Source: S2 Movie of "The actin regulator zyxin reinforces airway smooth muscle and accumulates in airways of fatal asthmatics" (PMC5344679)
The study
The authors ask what zyxin, a LIM-domain protein associated with the actin cytoskeleton, does when cells, airway smooth muscle and small airways undergo a brief stretch like that of a deep breath. They use mouse and human cells, mouse lung slices and human airway tissue.

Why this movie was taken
It is a zoomed region of S1 Movie, showing a living zyxin-/- mouse embryonic fibroblast that expresses zyxin-GFP in place of the missing protein, plus Lifeact-mApple to label actin stress fibers. The cell is given one transient stretch and release of 10% strain (4 s in the text), applied by an indenter pressing on the soft gel under it. Top left: zyxin (grey). Top right: actin (grey). Bottom left: overlay, zyxin green and actin magenta. Bottom right: black panel with a printed clock and a white oval whose meaning is not explained. The clock runs from 0 to 990 s over 100 frames, about 10 s per frame. The moment of the stretch is not stated; no scale is given.

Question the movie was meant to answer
How do the distributions of zyxin and actin in the cell compare before and after a single transient stretch, and over what time?

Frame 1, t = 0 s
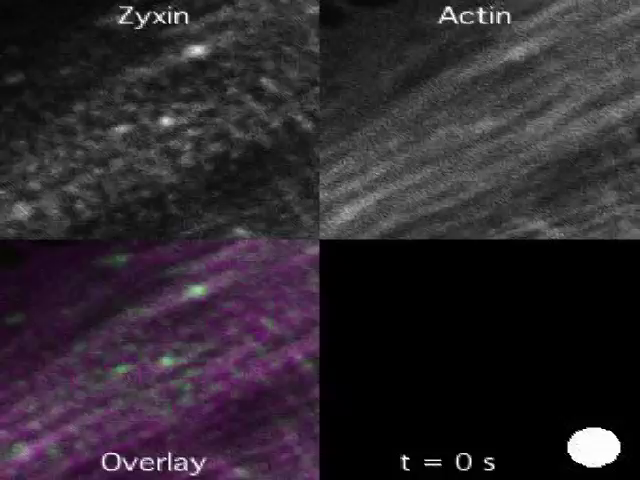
This fibroblast carries tension along stress fibers, contractile bundles of actin filaments that are crosslinked by α-actinin, pulled by myosin II and usually anchored at focal adhesions. In other fibroblasts, zyxin sits at adhesions and at α-actinin-rich dense bodies along the fibers. When a fiber locally thins and elongates under load, zyxin gathers there within seconds to minutes and helps bring in α-actinin and Ena/VASP proteins, which reinforce the bundle and promote actin assembly. Here zyxin-GFP replaces the missing protein, so its position reports where zyxin binds, while Lifeact-mApple reports filamentous actin. A brief 10% stretch will test whether a single overload damages the fibers and redistributes zyxin.

At 0 s, presumably before the stretch, the actin network looks intact: the fibers run nearly parallel and unbroken across the region, implying a shared axis of tension. Zyxin is mostly in small, faint puncta among and along them, probably dense bodies plus a diffuse cytoplasmic pool. A few spots are much richer in zyxin, and the brightest lies on an upper fiber where actin is also denser. It may be a small adhesion or a site of spontaneous strain under the cell's own contraction; one frame cannot separate these.

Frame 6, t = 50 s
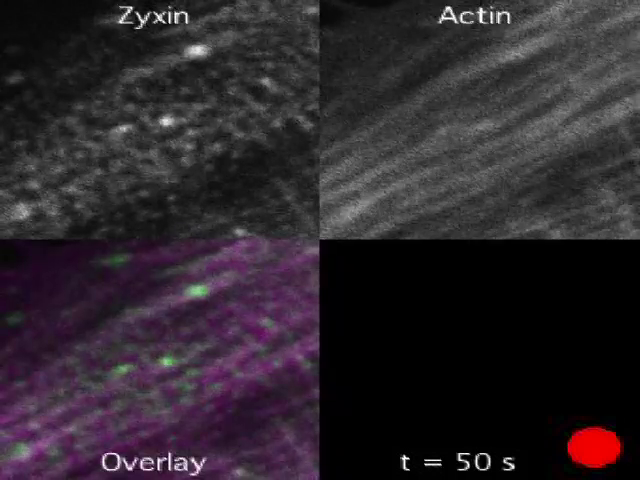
The fibroblast holds a mechanical steady state for these 50 s: actin fibers keep their course and continuity, with no new gap or thinned segment beyond frame-to-frame variation. Contraction and anchorage are therefore roughly balanced, giving a baseline for the stretch.

Zyxin is equally stable. The brightest spot on the upper fiber and the smaller ones below it stay in place without clearly growing or spreading along the fibers. Individual zyxin molecules probably still exchange with the cytoplasm within seconds to tens of seconds, as in other cells, so a steady spot implies balanced binding and release. Its fixed position and shape modestly favor an adhesion or stable dense body over an actively elongating strain site, though 50 s is too short to exclude the latter.

The oval marker changes at 50 s, probably flagging the stretch. The cell shows no obvious deformation, damage or zyxin recruitment yet, so this frame may precede the stretch or come too soon afterward for a response.

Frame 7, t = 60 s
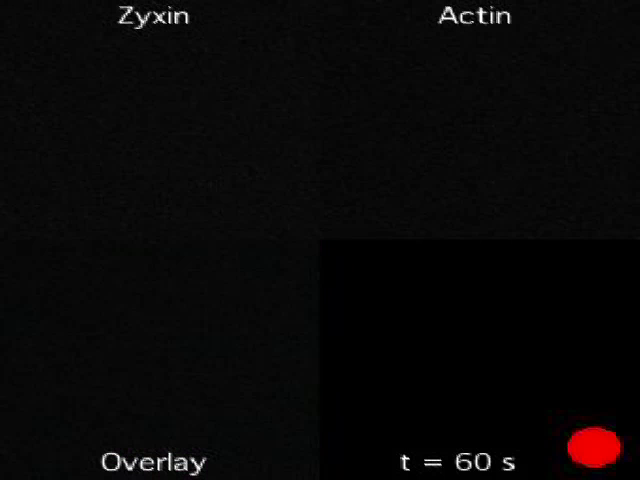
The fibroblast is probably being stretched and released around this moment, but its response cannot be seen. Zyxin-GFP and Lifeact-mApple both vanish across the whole region at once, and even brightening recovers no fibers or puncta. Actin disassembly or zyxin release could not do this: both would leave labelled protein diffusing in the cytoplasm. More likely the indenter carried the cell out of focus or imaging was interrupted; in the wider view of the same cell a very faint, broad glow remains over the cell, which favors extreme defocus, though stray light could also give it.

If this is the stretch, a 4 s pull is probably too fast for the bundles to remodel much, so crosslinks and filaments would bear the load. Weaker stretches of fiber could yield, and on release the fibers could go slack, but none of this is visible. With the marker still changed, the intact fibers and steady zyxin spots at 50 s were probably the last pre-stretch view, the baseline for judging damage and recruitment once signal returns.

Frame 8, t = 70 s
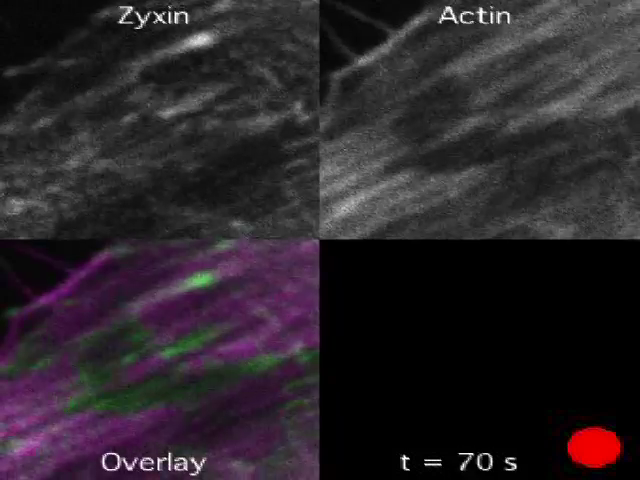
The stress fiber network has probably yielded locally under the stretch. Both labels return within 10 s, confirming that the blank at 60 s was not loss of the proteins. Actin, unbroken at baseline, has fallen to about half in a patch and in a long, fiber-parallel band, while neighbouring bundles keep their level and those leading into the band toward the margin look denser, as if they had shortened. So some bundles probably lost crosslinks, tore or pulled apart along their length; depolymerization alone seems less likely to be this fast.

Zyxin in the middle of these zones also drops, by about a fifth, and loses its small puncta; the overlay is zyxin-dominated there because actin has dropped more. At the two ends of the band zyxin is already above baseline, and streaks now run from the upper bright spot and from the central one. This may be early recruitment to strained, thinned fiber, where LIM domains are known to bind tensed actin. Repair is not yet evident.

The cell margin has pulled in too: the thin lamella that covered the corner of the region at 50 s is gone, leaving an actin-rich edge with thin processes, probably retraction fibers.

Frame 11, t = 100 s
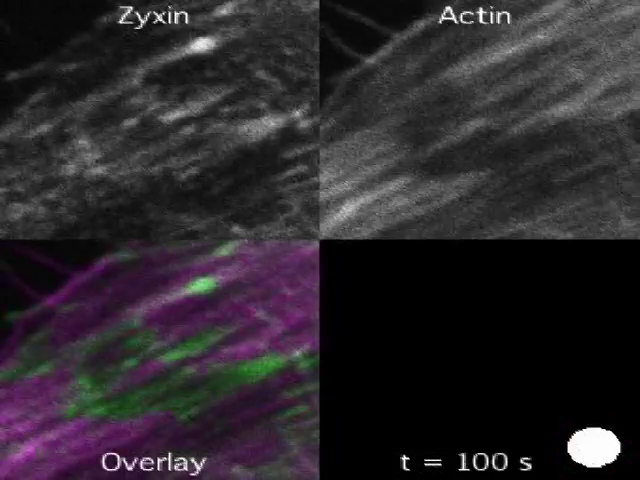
The fibroblast is now concentrating zyxin where the stretch weakened its fibers, the likely first step of repair. Zyxin strengthens most at the two ends of the long actin-poor band, clearly by 80 s, and then fills in between them as fiber-parallel streaks by 90 to 100 s. Neighbouring bundles that kept their actin gain little, and those leading into the band lose zyxin, so refocusing alone, which could sharpen the streaks, would not explain the pattern. Zyxin is probably being captured from the cytoplasm by the few filaments still spanning the band: these now carry the load of the lost ones, and strained actin binds LIM domains.

Actin has not clearly recovered. The band and the patch above it remain depleted, so zyxin is arriving before any visible rebuilding; α-actinin and VASP may be following it but are unlabelled. The upper bright spot has brightened and stays drawn out along its fiber, about half as long again as at baseline, which supports my reading of its streak as recruitment, although that fiber kept its actin.

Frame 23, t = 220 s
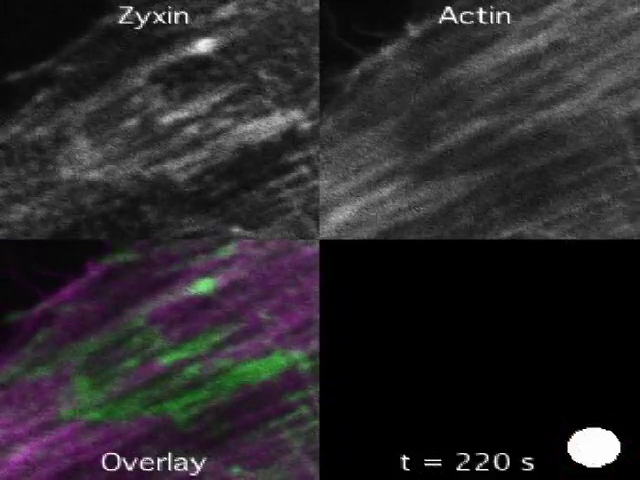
The fibroblast is consolidating zyxin on damaged fibers that are still lengthening. Between 100 and 220 s the patchy zyxin in the long band gradually lengthens and merges into sharper, nearly continuous parallel streaks joining its two ends, while zyxin landmarks at those ends move 8 to 10% farther apart along the fibers. The bundles just below stay zyxin-poor, so recruitment remains local, a steady build-up over two minutes. Thinned fiber that yields while the cell pulls on it is also typical of spontaneous strain sites, which thin and lengthen before repair (PMC3749209). Slow stretching rather than sudden parting suggests that the band is mechanically connected, probably through filaments and zyxin-bound material that still carry load.

Actin in the band has hardly returned. Lifeact rises slightly in the half nearer the margin but stays flat in the other half and along the lower edge; the band looks less sharply depleted partly because intact bundles dim. The zones remain zyxin-dominated, so repair is at most beginning.

The upper bright spot holds the level it reached by 100 s. At the cell margin, the thin actin processes fade or retract and small actin-rich bumps form, showing that edge remodeling continues.

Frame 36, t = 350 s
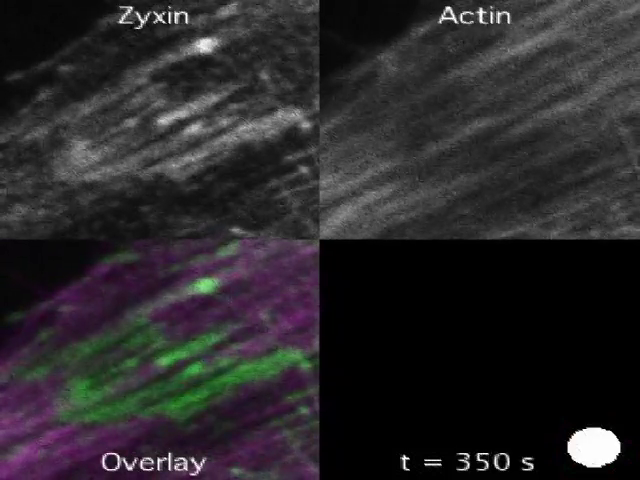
The fibroblast is still recruiting zyxin into the middle of the damaged fibers, while the end of the zone farther from the cell margin, which filled first, has begun to lose it. Between 220 and 350 s zyxin rises by about 10 to 20% through most of the zone and resolves into sharper parallel streaks, whereas the far end drops slightly. The bundles just below remain zyxin-poor. The two ends keep moving apart, by a further 3 to 6%, so the thinned fibers are probably still yielding under the cell's own pull. Fresh strained sites in the middle would keep capturing zyxin there, nearly five minutes after the probable stretch.

Actin is now returning. Fine fibers can be followed through formerly depleted zones, aligned with the zyxin streaks and with neighbouring bundles, and Lifeact in the band rises slightly even as intact bundles dim, which bleaching cannot produce. This fits slow rebuilding along surviving filaments, still far from complete, and zyxin still dominates these zones.

At the margin, the actin-rich bumps fade, so they were transient edge structures.

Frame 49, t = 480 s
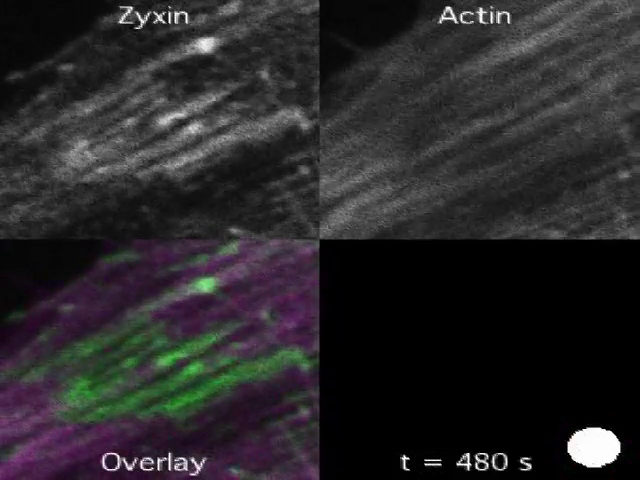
The fibroblast is at the turning point of its response: zyxin is still rising in the middle of the damaged zone and in its half nearer the cell margin, while the far end lets it go. From 350 to 480 s zyxin gains another 10 to 15% in the central streaks, the near half of the band and the patch above, levels off along the lower edge, and falls by about 15% in the broad streak at the far end. Over the same time zyxin across the rest of the cell changes by only about 1%, so bleaching explains neither trend. The bundles just below remain zyxin-poor. The ends of the zone now separate very little, so the fibers are probably becoming stiff enough to resist the cell's pull, and zyxin may leave first where strain eased first.

Actin keeps filling in as fine, aligned fibers: Lifeact rises a little in the band and along its lower edge while intact bundles dim, so the contrast between them narrows. The overlay remains zyxin-dominated, seven minutes after the 10 s blank.

At the margin, a thin actin process reappears, showing that edge remodeling continues.

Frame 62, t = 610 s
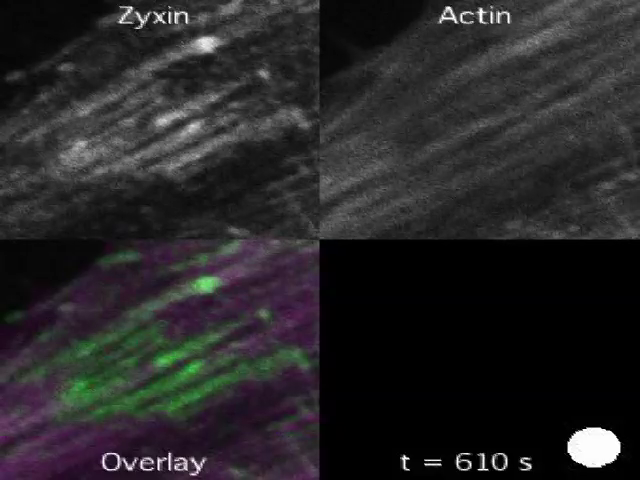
The fibroblast has begun to release zyxin from the lower and far parts of the damaged zone while retaining it elsewhere. Between 480 and 610 s, zyxin declines gradually at the far end and in the broad streak along the zone's lower edge, which thins and separates into narrower strands. The central streaks and the half nearer the margin hold nearly steady, and the fiber running from the upper bright spot gains a little zyxin and looks slightly more continuous. Zyxin over the rest of the cell falls only about 1%, so bleaching cannot explain losses of more than a tenth, and this is net release. One central streak now reaches more distinctly toward a small zyxin spot at its far end, possibly an anchorage.

Strain has probably eased sooner on some filaments than on others, as reinforcement or relaxation shares out the load; tension itself is not measured, but the zone has almost stopped lengthening. Fine actin fibers still cross it and keep their Lifeact signal while intact bundles dim further, so much of the difference between them has gone. The overlay remains zyxin-dominated about nine minutes after the blank, so recovery to the baseline pattern is slow and incomplete.

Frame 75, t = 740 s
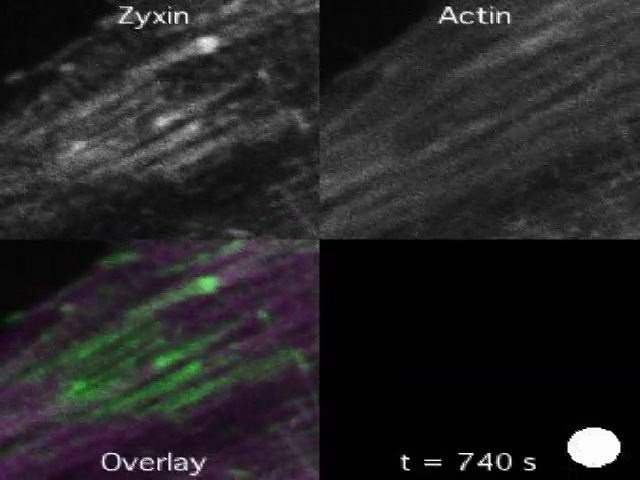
The fibroblast continues to lose zyxin slowly from its damaged fibers, and the decline now includes the central streaks. Between 610 and 740 s these dim by somewhat under a tenth and the small spot beyond them fades, so the more distinct connection I noted at 610 s did not strengthen into a clear anchorage. The broad patch at the end of the zone nearer the margin shrinks toward a compact spot, and the lower-edge streak and far end weaken further. The decline is gradual, without a sudden release. The zone has stopped lengthening and the bundles below stay zyxin-poor, so zyxin is thinning out in place rather than spreading along neighbouring fibers. The fiber running from the upper bright spot is the exception: it still gains a little.

Fewer strained binding sites, as load is shared out, would probably let zyxin dissociation outpace rebinding. Zyxin over the rest of the cell falls only about 2% in this time, so bleaching accounts for little of the loss. Actin still runs in continuous, aligned fibers through the zone and keeps its level there while intact bundles dim. Zyxin remains enriched in most of the zone over eleven minutes after the blank.

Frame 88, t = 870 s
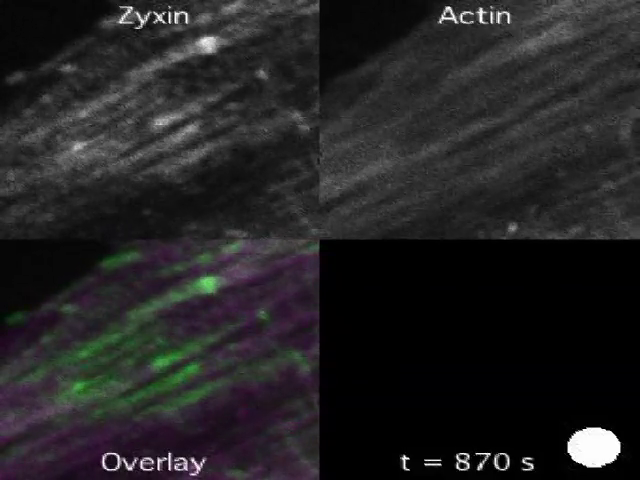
The fibroblast keeps clearing zyxin slowly from the damaged zone, leaving it mainly on a few persistent structures. Between 740 and 870 s the lower-edge streak, the haze between streaks and the two short central streaks all dim by about a tenth or more, though the central streaks and the compact spot at the end nearer the margin still stand out. The fiber running from the upper bright spot does not dim. This uneven loss again favors net release: zyxin probably lingers where filaments still bear concentrated load or where a denser, α-actinin-rich scaffold has formed. The small spot beyond the central streaks remains, but fainter.

Actin fibers stay continuous and aligned through the zone, with no renewed gap and no further lengthening, so the mended region appears to withstand the cell's own tension. Lifeact there is nearly steady while it keeps falling in the surrounding bundles. Away from the zone, a compact actin punctum appears at about 760 s and drifts slightly without a clear zyxin counterpart, perhaps a membrane-associated actin structure unrelated to repair.

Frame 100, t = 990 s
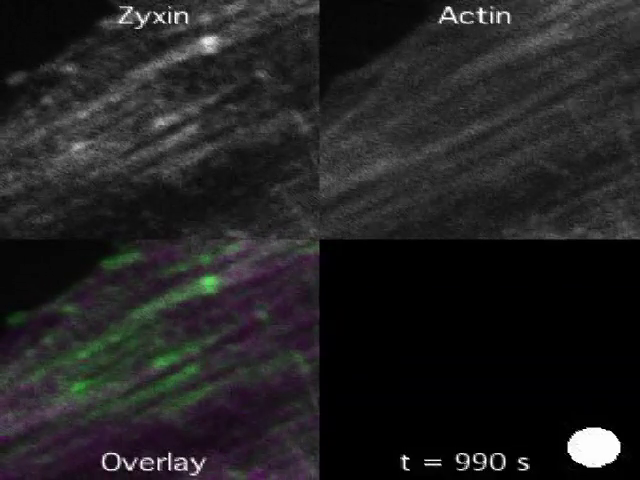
The fibroblast ends the movie still slowly losing zyxin from its damaged fibers, about fifteen minutes after the probable stretch. Between 870 and 990 s the two central streaks and the lower-edge streak dim and narrow a little more, with no sudden release; the lower and far parts of the zone are now near their pre-stretch level, though as streaks rather than puncta. The fiber running from the upper bright spot keeps its zyxin along a nearly continuous line, richer than before the stretch. This supports my reading at 70 and 100 s that this fiber also recruited zyxin, perhaps as a lasting reinforced bundle.

Actin fibers still run unbroken and aligned through the zone, so no second failure is visible. Once the cell-wide dimming of Lifeact is allowed for, the zone has regained roughly 70 to 85% of its pre-stretch actin, from about half at 70 s. The stray actin punctum fades from view by about 940 s; it may have disassembled or left the focal plane.

Overall, actin thinned within about 10 s, zyxin gathered over the next minutes while the weakened fibers lengthened, and its decline has lasted longer still. This order fits zyxin-guided repair, but without a zyxin-null cell here, the movie cannot show that zyxin was required.

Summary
Stress fibers carry the fibroblast's tension, and zyxin, whose LIM domains bind strained actin in other work, helps mend them. From 0 to 50 s the fibers were continuous, with zyxin mostly in small puncta. Both labels vanished at 60 s, probably during the stretch. By 70 s actin had fallen to about half in a patch and a long band while neighbouring bundles persisted, and a thin lamella at the margin had withdrawn, so some bundles had probably yielded or pulled apart. Zyxin gathered first at the band's ends, clearly by 80 s, filled in between them by 90 to 100 s, and formed nearly continuous streaks by 220 s. Meanwhile the weakened zone lengthened by roughly 15 to 25%, mostly by 350 s, as strain sites do elsewhere (PMC3749209). Zyxin left the end farther from the margin first, while the middle kept gaining until about 450 to 600 s; it then declined slowly and unevenly. Actin filled in gradually. This order fits local damage, zyxin capture on load-bearing filaments and gradual repair. Tension, α-actinin and VASP were not measured, so the mechanism is inferred.

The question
Largely answered for this cell. Before the stretch (0, 50 s), actin fibers are continuous and zyxin is punctate. Afterward, actin thins locally within about 10 s (70 s), and zyxin builds up in those actin-poor zones over the next minutes (100, 220, 350 s), peaking over the whole region at about 440 s, then declines over many minutes (610, 990 s) without returning to its punctate pattern. Zyxin elsewhere in the cell is nearly steady, so this is redistribution rather than bleaching. Actin in the zones rises while intact bundles dim, reaching roughly 70 to 85% of its pre-stretch level by the end once cell-wide Lifeact dimming is allowed for. The stretch itself is not visible, its timing is inferred, and one cell without an unstretched or zyxin-null control cannot show cause.

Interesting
1. Bundles leading into the damaged band lose zyxin while their actin becomes denser: zyxin is about a quarter below baseline by 100 s and keeps falling. They may have shortened and been unloaded as the band yielded, or damaged fibers may compete for a limited zyxin pool. Fairly sure of the loss, which is too fast and too local for bleaching; unsure of the cause. Test with photoconvertible zyxin, traction imaging and varied expression levels.

2. Zyxin leaves unevenly: the far end of the band fades first, from about 220 s, then the lower edge, then the central streaks, while the upper fiber keeps gaining to the end. The persistent fibers may still carry load or may have matured into reinforced bundles. Fairly sure of the pattern. Test by laser-cutting or inhibiting myosin late, watching zyxin release, and imaging α-actinin.

3. The cell margin pulls in with the stretch: the lamella present at 50 s is gone at 70 s, leaving an actin-rich edge with thin processes that mostly fade by 350 s, and it does not re-cover the corner by 990 s. The wider view shows the same retraction along that side, so a field shift is unlikely. Fairly sure of the retraction, unsure whether strain on adhesions or contraction drives it. Test with a membrane marker, substrate beads and traction imaging in stretched and unstretched cells.

